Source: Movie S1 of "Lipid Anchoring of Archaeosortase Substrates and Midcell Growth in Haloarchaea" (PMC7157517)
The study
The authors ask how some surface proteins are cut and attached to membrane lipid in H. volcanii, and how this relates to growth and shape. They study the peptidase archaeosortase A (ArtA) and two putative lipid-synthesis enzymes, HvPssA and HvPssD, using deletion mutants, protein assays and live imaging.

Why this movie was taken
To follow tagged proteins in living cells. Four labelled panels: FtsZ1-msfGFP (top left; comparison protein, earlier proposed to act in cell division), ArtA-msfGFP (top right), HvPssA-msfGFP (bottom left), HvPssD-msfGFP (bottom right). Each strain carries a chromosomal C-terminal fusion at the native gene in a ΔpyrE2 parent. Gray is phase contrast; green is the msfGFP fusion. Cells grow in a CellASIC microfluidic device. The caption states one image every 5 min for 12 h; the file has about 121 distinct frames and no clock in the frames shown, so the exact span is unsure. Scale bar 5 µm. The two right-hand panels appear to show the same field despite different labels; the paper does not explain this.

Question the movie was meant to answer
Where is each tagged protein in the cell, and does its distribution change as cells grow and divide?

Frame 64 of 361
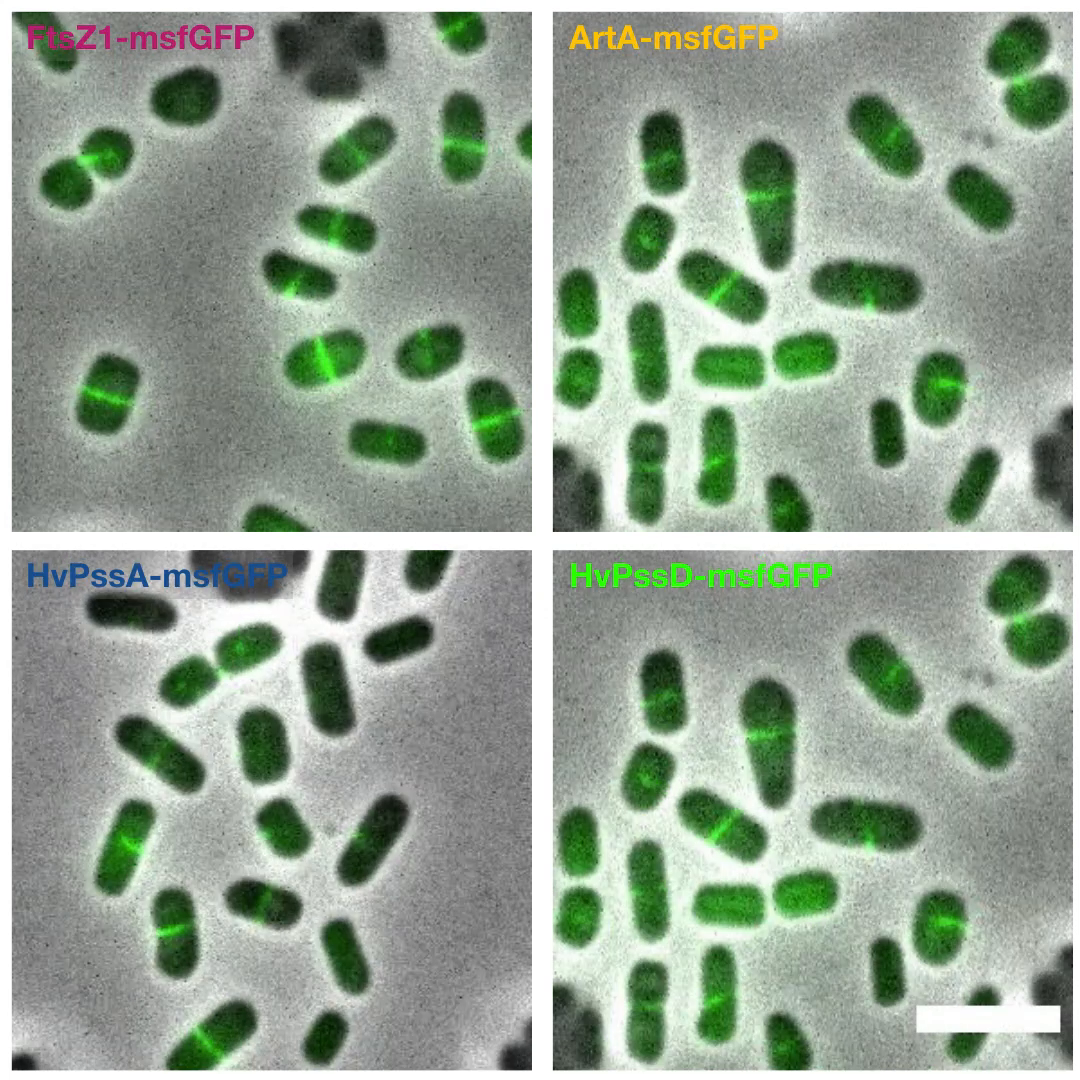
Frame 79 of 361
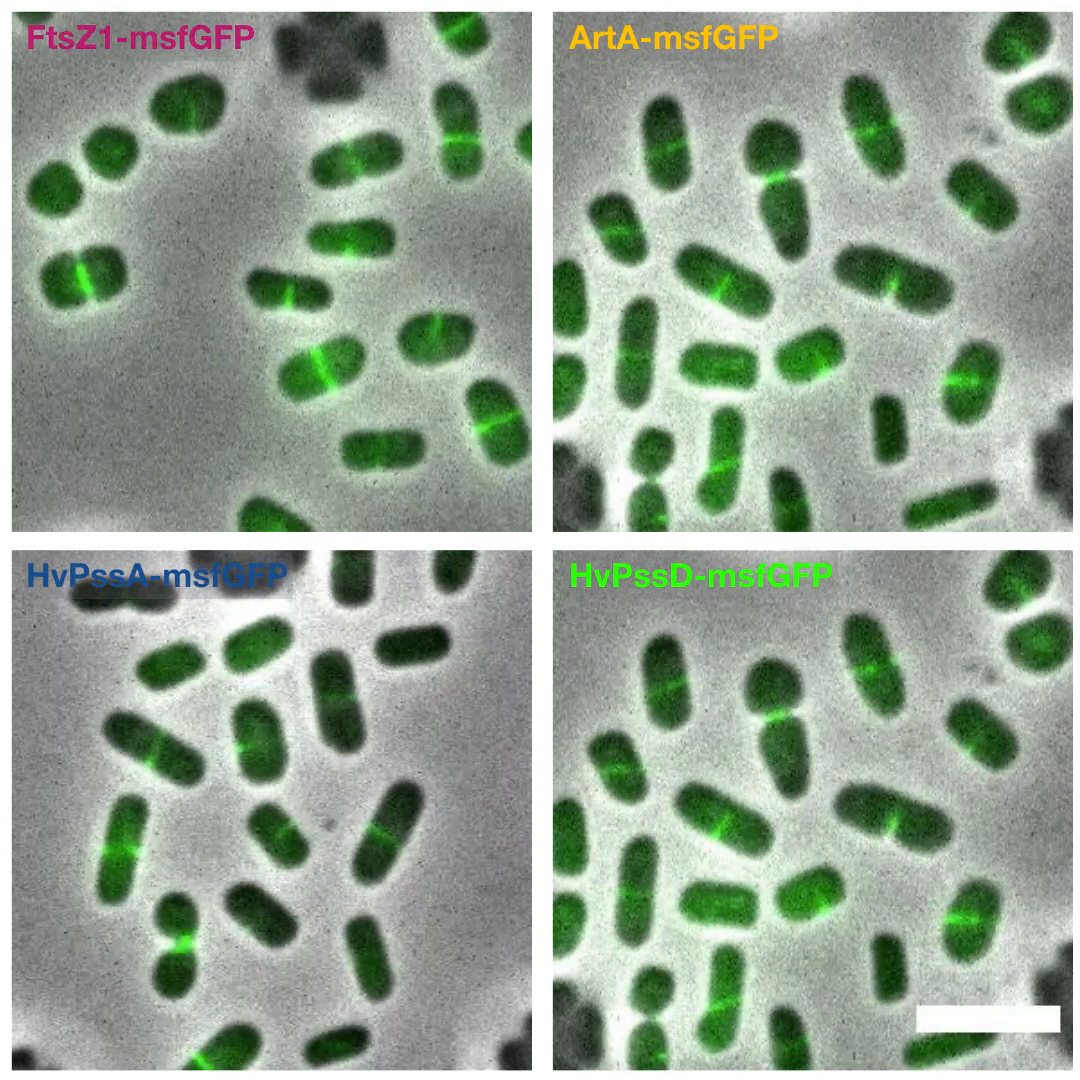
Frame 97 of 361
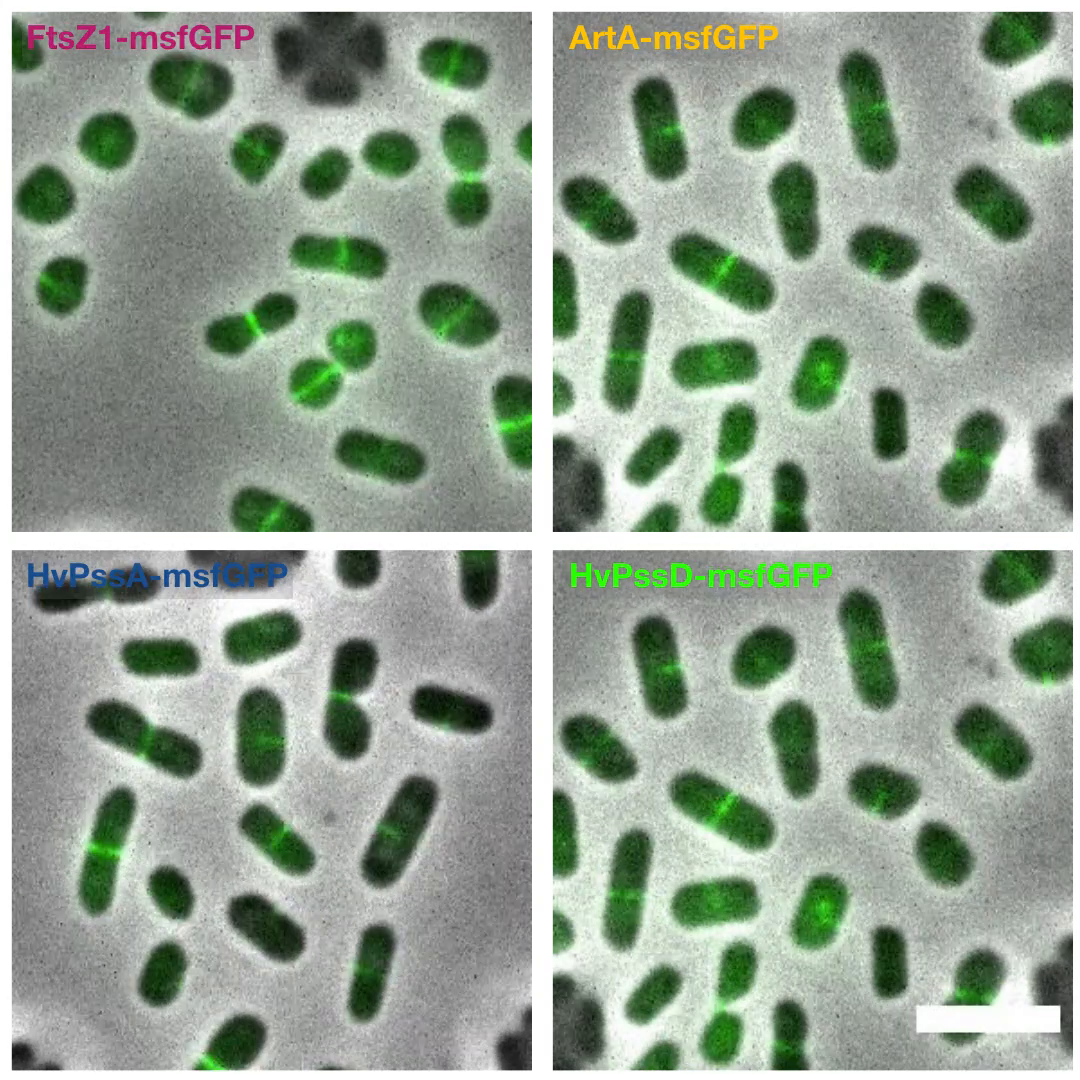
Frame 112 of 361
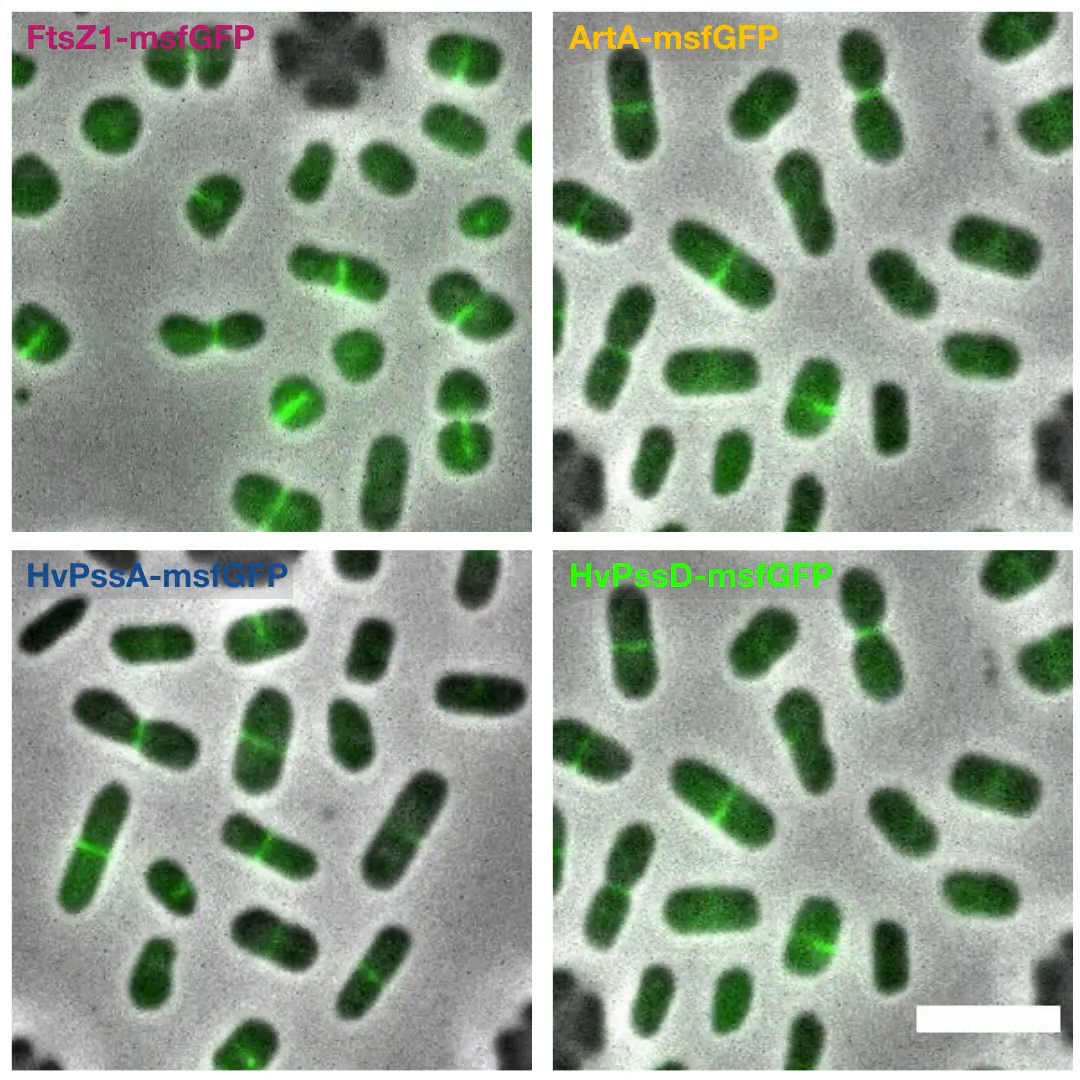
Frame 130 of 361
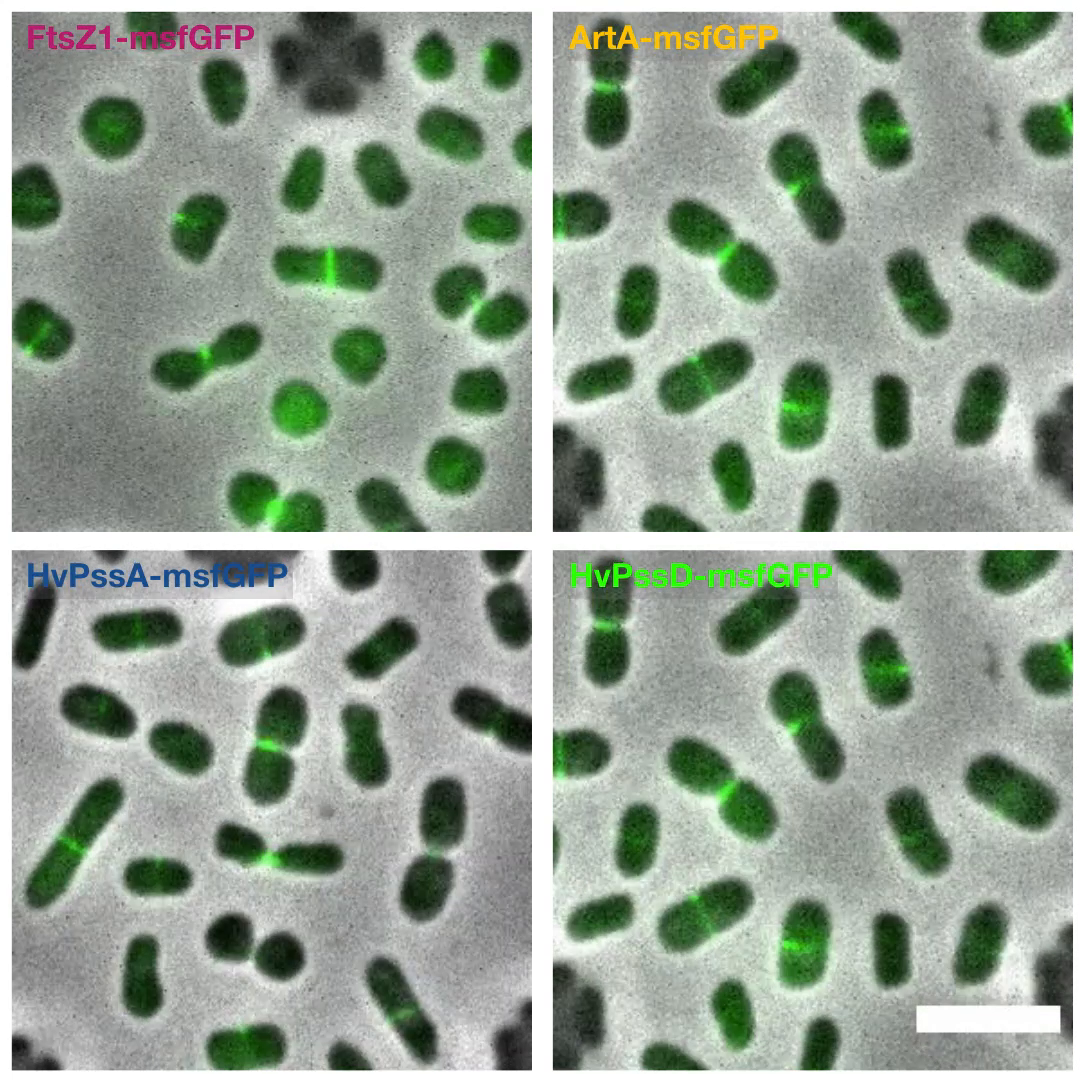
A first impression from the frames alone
FtsZ1 re-forms bands in daughters that still touch, pointing at the sister, roughly perpendicular to the cut just made. Seen: within about two acquisitions of a neck spot, one daughter carries a bright new band directed at its sister; in a second pair both sisters do. Established elsewhere: FtsZ1 returns early to the next site. Inference: septal FtsZ1 is probably released and captured locally before the daughter has a long axis. The initial plane might then be set by the old septum or by newborn shape, and alternate as in some cocci.

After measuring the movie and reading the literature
FtsZ1 bands cross some newborns before sisters part
In 4 of 10 divisions measured, the archaeal division protein FtsZ1 made a new band through one or both newborn cells, roughly at right angles to the cut just made; other divisions showed an oblique, parallel or no band, chance orientation is not excluded, and the same early behaviour was already published for this species.

The claim that needs most care is the cause: that FtsZ1 leaves the old septum and is caught in the daughter. Nothing in this movie follows molecules, so that is untested here. Nor can the movie say whether the first band sets the next division, because cells turn and the panel ends.

What is seen is sound. FtsZ1 is the archaeal tubulin relative that marks where Haloferax volcanii divides. In both pairs named by the first reader, new bands cross newborn cells just as the sisters part. In pair 1 one daughter has a band within about 1-12 degrees of the line joining the sisters; in pair 2 both do, within 1-6 degrees when clearest. Two more divisions show lines in both daughters while the old septum is still bright, so the band is not the old septum turned edge-on. The replayed frames add no evidence.

The pattern is not general. It holds in 4 of 10 divisions measured. One rod's daughter made a band parallel to the old cut, one division gave an oblique streak on which two measures disagree, one a late lateral spot, and three no clear band. If angles were random, four or more of the six banded divisions would fall within 30 degrees about one time in ten, or within 20 degrees one time in forty, and the cut-off was chosen after looking. A preference is therefore suggested, not shown. Newborn shape explains two divisions, but one daughter goes against it and the roundest give no long axis to test.

Bands were often short-lived: lost in 4 of 6 perpendicular-band daughters that could be followed. Both daughters of one division kept theirs, one flickering and turning for many images. I had first written transience too broadly.

The finding is largely known. Nussbaum and colleagues saw SepF rings in this species immediately after septum closure, often perpendicular to the old plane, and drew released FtsZ1 going directly to the next site. A methanogen and S. aureus show related geometry. The source paper shows the movie and Fig. 4A snapshots but reports no angle or loss. What remains is the five-minute FtsZ1 view, bands before parting in two divisions, and loss in some daughters. Photoconversion and a larger, blinded angle count would settle the rest.

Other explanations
1. Random orientation (about 35%). For: 6 of 10 divisions do not fit; P=0.10-0.17 at the 30 deg cut-off. Against: P=0.025-0.048 at 20 deg; agreement with published SepF.
2. Remnant of the old ring drawn into one daughter and dispersing (about 12% as the whole story; likely in E2 and E13, possible in pair 1, where only one sister has the band and it ends as a spot). Against: both sisters in pair 2, E3 and E10.
3. Old septum seen edge-on after tumbling (about 5%). For: cells turn. Against: E3 and E10 show old septum and new lines together; a closed septum is not a full-width line through a daughter.
4. Replay, display or focus artefact (under 3%). Replay is real but the events lie in distinct images. Clipping affects intensity more than angle.
5. Tag effect: not testable; Fig. S3D gives normal shape for ArtA, HvPssA and HvPssD fusions but does not include FtsZ1-msfGFP.
Rivals 1 and 2 can hold together with real assembly, so figures do not sum to one.

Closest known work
Nearest: PMC8187382 (Nussbaum 2021; opened), same species. SepF-GFP: "Immediately after septum closure, new SepF rings appeared at the future cell division plane in the daughter cells, often perpendicular to the old division plane." Its Fig. 10 has FtsZ1 released from the septum going directly to the future site, and it cites earlier work for FtsZ1 arriving shortly after the last division. Same: early timing, frequent perpendicular plane, release-and-capture idea. Left as new: the FtsZ1 view at 5 min, lines before sisters part in 2 divisions, and band loss in 4 of 6 followed daughters.
PMC8178401 (M. smithii; opened): FtsZ at future planes while the old constriction finishes; fixed ovococci.
PMC7427965 (S. aureus; opened): early divisome in attached sisters, next plane perpendicular to the last; a bacterium.
PMC7714787 (FtsZ1 super-resolution; opened in part): ring structure.
Liao 2021 (FtsZ1/FtsZ2) was not found in the open collection, so it may hold more of this.

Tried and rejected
Frames 265-304 as an independent repeat: replay. Universal perpendicular rule: 6 of 10 against. Universal transience, as I first put it: E3 daughters keep bands. Random angle "under 5%", as I first put it: withdrawn after the chance test. Shape as sufficient rule: E10 second daughter against. Strip measure as sole angle test: unstable, disagreements listed. Mass balance of septal FtsZ1: not attempted, green is clipped. Comparing first and next plane: cells turn and the panel ends.

